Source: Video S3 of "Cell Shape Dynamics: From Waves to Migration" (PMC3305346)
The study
The authors film Dictyostelium discoideum amoebae, extract the cell outline with an active contour (snake) algorithm, and measure how local boundary shape and motion change over time in cells on surfaces and in cells with reduced surface contact.

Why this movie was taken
It is an additional example of a wild-type (AX3), starved, self-aggregating cell migrating on a surface. The cytoplasm is dyed with CellTracker Green and shown in grey; it marks the whole cell body, not a specific protein. The coloured outline is computed: 400 boundary points coloured by local curvature, with red for strongly convex and, judging from the frames, blue for concave; the scale is cut off at a maximum. Only the analysed cell is outlined; other cells may enter the view. Single panel, confocal fluorescence, 40× objective. The methods give one image every 4 s; the caption gives 40 min in total. Many file frames seem to be duplicates, so the interval per distinct frame is unsure. Yellow scale bar 5 µm. No clock is printed.

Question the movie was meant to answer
How does the local curvature of the cell boundary change over time as the cell migrates, and where are strongly curved regions found?

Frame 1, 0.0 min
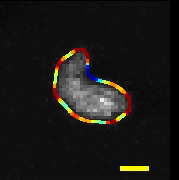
This is a single starved Dictyostelium amoeba, a cell at the stage when neighbours normally signal with cAMP pulses and stream together. In such cells, Ras and PI3K activity and Arp2/3-driven actin assembly are known to push out pseudopods at the front, while myosin II contracts the cortex at the sides and rear. Adhesion to the surface lets these forces move the body. The dye fills the cytoplasm, so the movie reports shape rather than any of these molecules. It asks where the boundary becomes sharply curved, and whether those regions persist, travel or vanish as the cell migrates.

At the start the cell is already asymmetric, bent around one deep concavity that separates a narrower, dimmer lobe from a broader, brighter one, about 15 µm across at its longest. The strongest convexity caps the two lobe ends, with smaller convex patches spaced along the opposite, outwardly bowed side. The narrow lobe is probably thinner, with less dyed cytoplasm in the optical section, which would suit either a young pseudopod or a retracting tail. The notch could mark a turn or the gap between two competing protrusions. One frame cannot show which end leads; the next movements should.

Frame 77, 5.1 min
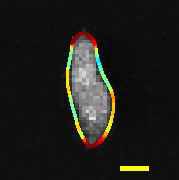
The cell settles its competition between lobes and becomes a single elongated body, the polarised shape expected of an aggregation-competent amoeba. The formerly narrow lobe lengthens by about 1.7 min, first as a dim tip that then brightens to match the body. That suggests cytoplasm filling a new pseudopod, so I now favour protrusion over a retracting tail. The broad side lobe shrinks by 2.5 min and its end becomes the opposite pole by 3.3 min, while the deep notch opens into gently concave flanks. Actin-driven extension of one lobe, with myosin II contracting the other, is the likely mechanism, though neither protein is labelled.

By 5.1 min the cell is about 20 µm long, with strong convexity concentrated at both poles. Staggered flank bulges slide away from the extended pole while the length hardly changes: between about 3.1 and 5.2 min one falls from about 7 to 12.5 µm behind it, and the opposite one from about 5 to 8 µm. This fits curvature passing rearward from a front there. The view probably follows the cell, so it does not show whether the bulges also move over the surface.

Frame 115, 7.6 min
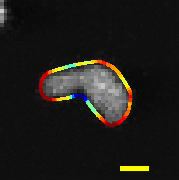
The amoeba abandons its long axis and turns by growing a new pseudopod from its flank, roughly at right angles to the body. A convex patch there sharpens between 6.0 and 6.8 min while staying at about the same distance from the former presumed front. This qualifies my earlier idea of bulges passing rearward: this one persists and becomes a protrusion site. At 7.2 min it is a dim, pointed stub; by 7.6 min it is a blunt arm about 8 µm long, filled with dyed cytoplasm. It is not the only attempt: from 7.1 to 7.4 min a still fainter extension reaches beyond the outline from the opposite flank, then vanishes, probably a second thin pseudopod that lost at once.

Meanwhile the body shortens from about 18 to 13 µm by 7.2 min, and the old pole is absorbed into the outer shoulder of the bend. Local actin assembly probably drives the arm, with cortical contraction helping to push cytoplasm into it. The deepest concavity forms where the arm meets the old body.

Another cell appears about 12 µm away, roughly on the arm's side; cAMP from it could have biased the turn, but a spontaneous side pseudopod would look the same.

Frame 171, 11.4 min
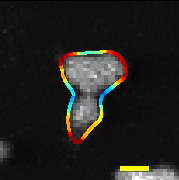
The amoeba completes its turn, then changes direction again. The new arm takes over as the front: by 8.2 min the cell stretches to about 21 µm, and the deep bend behind the arm shifts toward the old body, about 5.5 µm from the rear by then and about 3 µm by 8.9 min, before flattening out by 9.5 min. This supports curvature passing rearward as the cell moves, though here it is a concavity. The rear is then drawn in, shortening the cell to about 13 µm by 10.8 min with the leading end fuller, probably through myosin II contraction without matching advance in front.

A side pseudopod then starts at right angles. The flank bulges at 10.9 min, a dim process shows beyond the outline at 11.0 min, and by 11.2 min a thin stalk stands there and is swelling with cytoplasm. By 11.4 min a fresh dim, pointed tip extends from this lobe, while paired concavities mark the neck joining it to the old body. Protrusion thus comes before filling, and the filled lobe soon makes a second dim tip. The only neighbour visible when it starts lies on the opposite side; cells come into view on the tip's side only from about 11.1 min, so attraction from beyond the view is possible but not shown.

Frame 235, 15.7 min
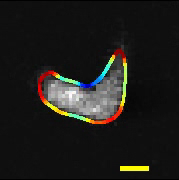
The amoeba turns its narrow lobe into the new front, splits that front and keeps one branch, then turns again with a side pseudopod. By 12.1 min the neck has opened and the cell is stretched to about 25 µm. It slips between two neighbours, touching one at about 12.3–12.6 min, and leaves both behind, so any attraction to them does not last.

At 13.5 min the leading edge is forked, with two sharply convex tips flanking a concave notch. By 14.2 min one branch leads, filled with bright cytoplasm, while the other is a side corner about 10 µm behind, softened by 14.9 min. That fits convexity passing rearward as the body advances past a losing pseudopod. Probably the two tips compete for actin assembly, and cortical contraction absorbs the loser.

At about 15.1 min a sharp corner rises on the flank just behind the bright front, and by 15.3 min it is a pointed arm roughly at right angles to the body. Bright cytoplasm fills this arm by 15.7 min, leaving the old front as a rounded outer corner and the deepest concavity inside the bend. So the front has not swung round; a new pseudopod has replaced it. The thin, pointed tail is now the dim end, so dimness alone cannot identify a front.

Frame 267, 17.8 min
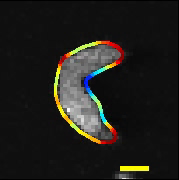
The amoeba abandons one heading for another, again by starting a new pseudopod and absorbing the old front. At 16.0 min its broad front hooks toward the tail with one corner. From 16.1 min the other corner extends, and by 16.4 min it is a tapered tip leading the other way, stretching the cell to about 24 µm; the hump behind it is the losing corner of that front. This hump falls from about 10.5 to 7.5 µm from the rear by 17.1 min, as does the opposite concavity (13 to 8 µm), again supporting rearward passage of curvature.

The cell shortens to about 17 µm by 17.5 min as a dim, pointed pseudopod sprouts from a flank. Its site first sharpens only at about 17.3 min, ahead of the convex patch that had been drifting rearward on that side. By 17.8 min bright cytoplasm fills this arm, the old front is reduced to a sharp outer corner, and the deepest concavity lies inside the bend. Actin assembly probably drives the arm while cortical contraction shifts cytoplasm into it. A bright object, only partly in view, now lies about 6 µm beyond its tip; if it is a cell, cAMP guidance is possible but unproven.

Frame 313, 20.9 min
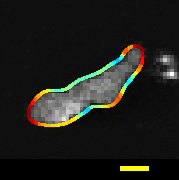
The amoeba gives a clear case of why curvature appears to move rearward: a bend holds its ground while the body travels past it. Its newest arm first forks at 18.3 min; the dim, pointed branch wins and stretches the cell to about 22 µm by 18.8 min. The front then stalls beside the bright object, now fully in view: a two-lobed body only about 5 µm across that keeps its shape and place, so probably debris or a cell fragment rather than a crawling neighbour. The rear draws in, probably through myosin II contraction, leaving a blunt, two-cornered front.

By 19.7 min one corner grows into a bright lobe pointing away from this body. An obstacle may have blocked advance, but a spontaneous turn would look the same, and cAMP attraction is unlikely to be involved. From 19.7 to 20.7 min the concavity inside this bend stays within about 1 µm of one place relative to the immobile body, while the rear closes on it from about 11.5 to 4 µm. Adhesion to the surface probably anchors it.

At 20.3 min the front forks into two dim tips, but neither wins. By 20.6 min a third dim pseudopod sprouts from the flank about 6 µm behind them; it sweeps forward, leads by 20.7 min and is filled with cytoplasm by 20.9 min, and the fork is reduced to a flank bulge.

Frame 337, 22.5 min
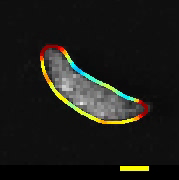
The amoeba leaves the immobile body behind and makes a more gradual turn, steering its existing front rather than abandoning it for a flank arm. First the narrow end near that body is drawn in, shortening the cell from about 23 to 18 µm by 21.1 min, and the flank bulge is absorbed. This supports that end being the rear, probably retracted by myosin II.

At 21.7 min one side of the front rises into a new lobe, and the rest of the old front becomes a convex shoulder. By 22.2 min the lobe has a dim tip partly outside the outline; by 22.5 min it is a fuller, rounded front and the cell is about 21 µm long. Actin assembly biased to one side of the front probably steers it.

Meanwhile the shoulder falls from about 14 to 7 µm from the tail tip. Measured away from the edge of the filmed field, the front advances about 7 µm but the shoulder only about 2 µm, so a convexity, too, can stay nearly in place while the body passes it. Movement along that edge cannot be measured, so this case is weaker than the bend beside the immobile body.

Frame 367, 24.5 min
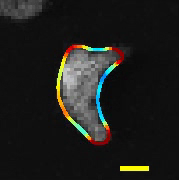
The amoeba again replaces its leading front with a side pseudopod, but this one grows from an existing corner of that front. The head broadens at 22.8 min and is square-ended by 23.5 min. One front corner then slips from about 17 to 13 µm from the tail while another point leads. By 24.5 min this trailing corner has become a dim-tipped arm roughly at right angles to the body. The former tip no longer advances but survives as a convex corner, joined to the arm by a concave edge. So a corner falling behind is not necessarily a lost pseudopod; actin assembly probably restarts there.

The opposite flank's corner closes on the tail, from about 17 to 13 to 11 µm by 23.5 min, matching earlier rearward passage. The cell then shortens from 21 to 17 µm, probably by myosin II contraction, and the inner flank becomes one long concavity.

A neighbour appears ahead at about 23.6 min, but the arm grows away from it across a visible gap of about 7 µm. Contact therefore seems unnecessary for this turn, although thin protrusions could be missed.

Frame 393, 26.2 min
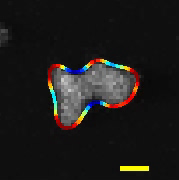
The amoeba runs two pseudopods at once, then abandons the newer one. The side arm has filled with cytoplasm by 24.7 min, but at 25.1 min the remaining corner of the old front sends a thin, dim process toward the neighbour, at first outside the computed outline. By 25.4 min this too is filled, making the cell Y-shaped with a deep concavity between the arms.

The new arm comes within about 2 µm of the neighbour without visible contact, then withdraws, slowly by 26.0 min and abruptly by 26.2 min, leaving a sharp corner. Its distance from the tail tip falls from about 19 to 11 µm, while the side arm broadens into an 8 µm lobe and a second deep concavity forms at its base. Probably the arms compete for actin assembly, and cortical contraction drives the loser's cytoplasm toward the winner.

Growth toward the neighbour fits cAMP attraction, but its loss shows any such cue did not prevail. The losing arm was bright, so bright filling does not predict which front wins.

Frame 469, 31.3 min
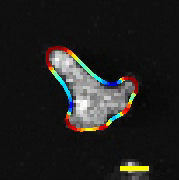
The amoeba drops two competing pseudopods for a third, then turns by extending a corner of its front and drawing in the rear. At 26.4 min a new pseudopod rises from the concavity beside the broad side lobe. The lobe tapers to a dim tip by 26.9 min, then withdraws by 27.4 min while its rival broadens. Neither becomes the front: from about 27.5 min a protrusion at the withdrawn lobe's base takes the lead, and by 27.9 min the rival and the old tail are merging into the blunt rear of a single body about 18 µm long.

At 28.7 min a small, dim-edged pseudopod rises from the concave flank, fills, closes on the rear from about 11 to 9 µm and flattens by 29.5 min. From 29.4 min a different, dim-tipped arm grows from a corner of the front, at right angles by 29.6 min. It points away from a two-lobed body matching the immobile one seen at 20.9 min, so probably the same landmark rather than a new neighbour.

By 30.4 min this arm is a broad lobe and the tail has been drawn in, probably by myosin II. The concavity inside the bend closes on the tail tip from about 16 to 8 µm, yet shifts only about 3 µm relative to the landmark, again suggesting an anchored bend. At 30.8 min the cell has four convex corners with concavities between them. By 31.3 min one corner of the lobe is the bright, 10 µm arm, another forms a dim hook, and the tail and remaining corner merge into a blunt base.

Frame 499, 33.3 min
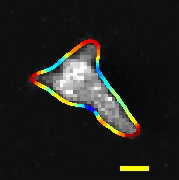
The amoeba settles on its long arm as the front, runs straight for about a minute, then splits its leading edge in two. The hook is absorbed by 31.6 min. The blunt base rounds and then narrows into a tail by 32.3 min, while the cell stretches from about 16 to 23 µm by 33.0 min; actin assembly probably drives the front as myosin II gathers in the rear. Bright cytoplasm shifts forward from the base to mid-body by 32.0 min and into the head by 33.0 min.

At 32.3 min a corner flanks the dim leading tip without growing out. It falls from about 12 to 8 µm from the tail by 33.0 min, then flattens; the opposite concavity closes from about 15 to 8 µm between 32.6 and 33.3 min. Both match earlier rearward passage, at roughly 6–10 µm per minute toward the tail.

The front forks at 33.0 min, and its tips spread from about 8 to 12 µm apart by 33.3 min as the cell begins to shorten. Both are dim and pointed, with bright cytoplasm held behind them, so probably neither pseudopod has yet won.

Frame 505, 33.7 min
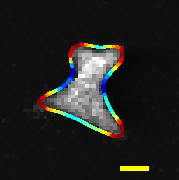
The amoeba favours one arm of its fork, which takes the bright cytoplasm and steers sideways, away from its rival. By 33.4 min the arm's dim tip hooks outward and its former end is left as a rounded shoulder. Bright cytoplasm then streams out of the old head into the arm by 33.6 min. Probably actin assembly is concentrated on one side of the arm, with cortical contraction helping to fill it. The shoulder does not fade but sharpens, so by 33.7 min the new front is a square-ended lobe about 9 µm wide, with two convex corners that could each start the next pseudopod.

The contest is not over: the rival arm stays pointed and dim without growing, with faint dye just beyond its tip, and is not absorbed. Its distance from the tail tip falls from about 20 to 15 µm. The concavity between this arm and the tail moves from about 9 to 6.5 µm from the tail tip, then flattens, matching earlier rearward passage. Meanwhile paired concavities deepen at the favoured arm's base, where a narrower neck joins it to the old body.

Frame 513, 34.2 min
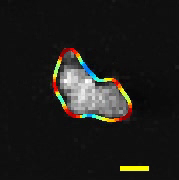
The amoeba reverses the outcome of its fork: the dim, pointed rival, which had stopped growing, revives and replaces the bright lobe.

The rival's tip blunts by 33.8 min and widens by 34.0 min into a square-ended lobe about 6 µm across. Its corner nearest the bright lobe then grows into a dim tip. Actin assembly probably restarts in this arm and then concentrates at one corner.

The bright lobe rounds off slowly at first, then collapses quickly after 34.0 min. Its end falls from about 17 to 6.5 µm from the tail tip, leaving a low shoulder. Bright cytoplasm moves from it through the mid-body into the winner, probably driven by cortical contraction, and again filling fails to predict the victor. The concavity between the arms sharpens while both stand, then opens as the loser is absorbed. No neighbour is in view to explain the reversal.

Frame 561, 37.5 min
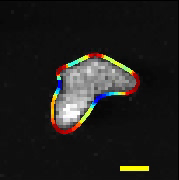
The amoeba makes its revived arm the front, stretches behind it, then turns by growing one corner of that front. The dim tip of 34.2 min fills and widens into a rounded head by 34.5 min, and a second dim stub then sprouts from the side of this head and leads by 34.7 min, leaving the first tip as a flank hump at 34.8 min. By 35.3 min the cell is a spindle about 19 µm long, with the same tail.

The front then broadens, and at 35.9 min its two sharp corners stand about 7 µm apart. One corner splits at about 36.4 min: its outer point stays small, while the other becomes a dim stub, fills into a bright, blunt lobe by 36.9 min and reaches about 8 µm long by 37.5 min, roughly at right angles to the tail. Local actin assembly probably extends it, while myosin II contraction draws in the blunting tail and helps fill the lobe.

The opposite front corner becomes the apex of the bend, and the small outer point a second hump beside it, so both losers persist as sharp convexities. The concavity inside the bend deepens while closing on the tail tip from about 13 to 8 µm, again matching rearward passage. No neighbour is visible to explain the turn.

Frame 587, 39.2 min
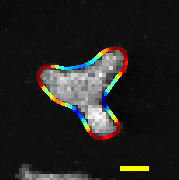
The amoeba straightens its turn, then splits its front into two competing pseudopods. By 37.7 min the bright lobe leads; the smaller outer hump has flattened, while the apex of the old bend remains convex and is soon carried into the blunt tail end. This lobe broadens, its outer corner becoming a dim tip at 38.1 min, and the cell reaches about 18 µm long, with the tail trailing on the same side as before. The lobe's inner corner never grows: it drops from about 11 to 6 µm from the tail tip by 38.9 min and is then smoothed out, matching earlier rearward passage of convexity.

At 38.6 min the head has three sharp corners. The one nearest the tail becomes a narrow arm by 38.9 min, and takes in the brightest cytoplasm. By 39.2 min its end has widened from about 3.5 to 5 µm, with paired deep concavities at its base. Local actin assembly probably drives it, while cortical contraction helps fill it. The other lobe remains, so neither has won. The arm points roughly toward a neighbour about 6 µm away, so cAMP guidance is possible but unproven.

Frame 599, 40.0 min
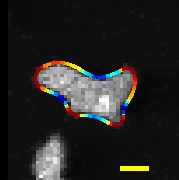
The amoeba drops its bright arm and makes the competing lobe its front, again abandoning a filled pseudopod. The lobe sharpens, then sends out a tip that is dim at 39.7 min, stretching the cell from about 16 to 17.5 µm. By 40.0 min cytoplasm has filled this tip and rounded it with little further advance, so protrusion probably precedes filling.

Meanwhile the arm shrinks from about 6.5 to under 3 µm, and its bright patch moves back into the body. Cortical contraction probably drives this retraction while actin assembly shifts to the winner. The arm's paired concavities become shallow flanks around a pointed remnant. Growth toward the neighbour again proved temporary, weakening cAMP guidance as its explanation.

A flank corner sharpens by 39.5 min without growing, and falls from about 5.5 to 9 µm behind the leading tip, matching earlier rearward passage. It now lies about 4.5 µm from the neighbour. The remaining lobe is probably the tail. At the end, strong convexity still marks the front, tail and losing protrusions, with concavities between them.

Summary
This starved Dictyostelium amoeba migrates by repeatedly making pseudopods, letting them compete, and absorbing the losers. In such cells, Arp2/3-driven actin assembly is known to extend pseudopods, while myosin II contracts the flanks and rear; neither is labelled here. Other work on starved Dictyostelium distinguishes splitting of an existing pseudopod from new ones on inactive flanks, with about 40% later lost [PMC2668753]; this cell shows both kinds. The bent cell of 0.0 min became an elongated body by 5.1 min. It turned by growing a flank arm (7.6, 11.4, 15.3, 17.8 min), by reusing a corner of its front (24.5, 29.6, 37.5 min), and by steering its existing front (22.5 min). Its front forked at 13.5, 18.3, 20.3 and 33.0 min. Outcomes were reversible: a third pseudopod beat both competitors at 20.6 and 27.5 min, a stalled rival replaced a bright lobe by 34.2 min, and a filled arm was dropped by 40.0 min. Between turns the cell stretched to about 18–25 µm, then drew in its rear, probably by myosin II contraction. This cycle of protrusion, selection and retraction lets it keep changing direction while staying polarised.

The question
The movie answers much of this. Strong convexity marks pseudopod tips, the corners of broad fronts, the tail and shrinking losers (24.5, 33.7, 40.0 min). The deepest concavities lie inside bends (0.0, 15.7 min), between competing arms and at their bases (33.7 min). Curvature changes as pseudopods grow, fork and are absorbed. Many convex and concave regions also pass from front to tail as the cell advances (3.1–5.2, 16.4–17.1, 19.7–20.7, 32.3–33.3 min), closing on the tail at roughly 6–10 µm per minute in the faster cases I traced, while some corners become new fronts (24.5 min). Whether these waves are regular remains unresolved, because the view probably follows the cell and fixed landmarks are rare; some dim tips also extend beyond the outline.

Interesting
First, a bend stayed within about 1 µm of one place relative to an immobile body for a minute while the rear closed on it from about 11.5 to 4 µm (19.7–20.7 min); another shifted only about 3 µm as the tail came 8 µm closer (29.6–30.4 min). Adhesion may anchor them. I am confident of the motion, less of the cause. Imaging substrate contacts by TIRF or interference reflection in fixed coordinates, with talin mutants, would test this.

Second, many pseudopods began as dim tips and filled later (7.2–7.6, 11.0–11.4, 39.7–40.0 min), yet filled arms still lost (26.2, 34.2, 40.0 min). Filling may follow protrusion without committing the cell to it. I am fairly sure of the sequence, but dimness could mean a thin or out-of-focus tip. Three-dimensional imaging with LimE and myosin II reporters could show what precedes loss or revival.

Third, neighbours predicted turns poorly: a pseudopod started opposite the only visible one (11.0 min), another grew away (24.5 min), and arms were dropped after approaching (26.2, 40.0 min). The small body passed at 18–21 and 29–31 min is probably not a live neighbour, so it says nothing about cAMP. Internal pseudopod dynamics may outweigh weak cAMP cues. My confidence is low with one cell; a cAMP sensor or controlled gradients, compared with isolated cells, would test it.

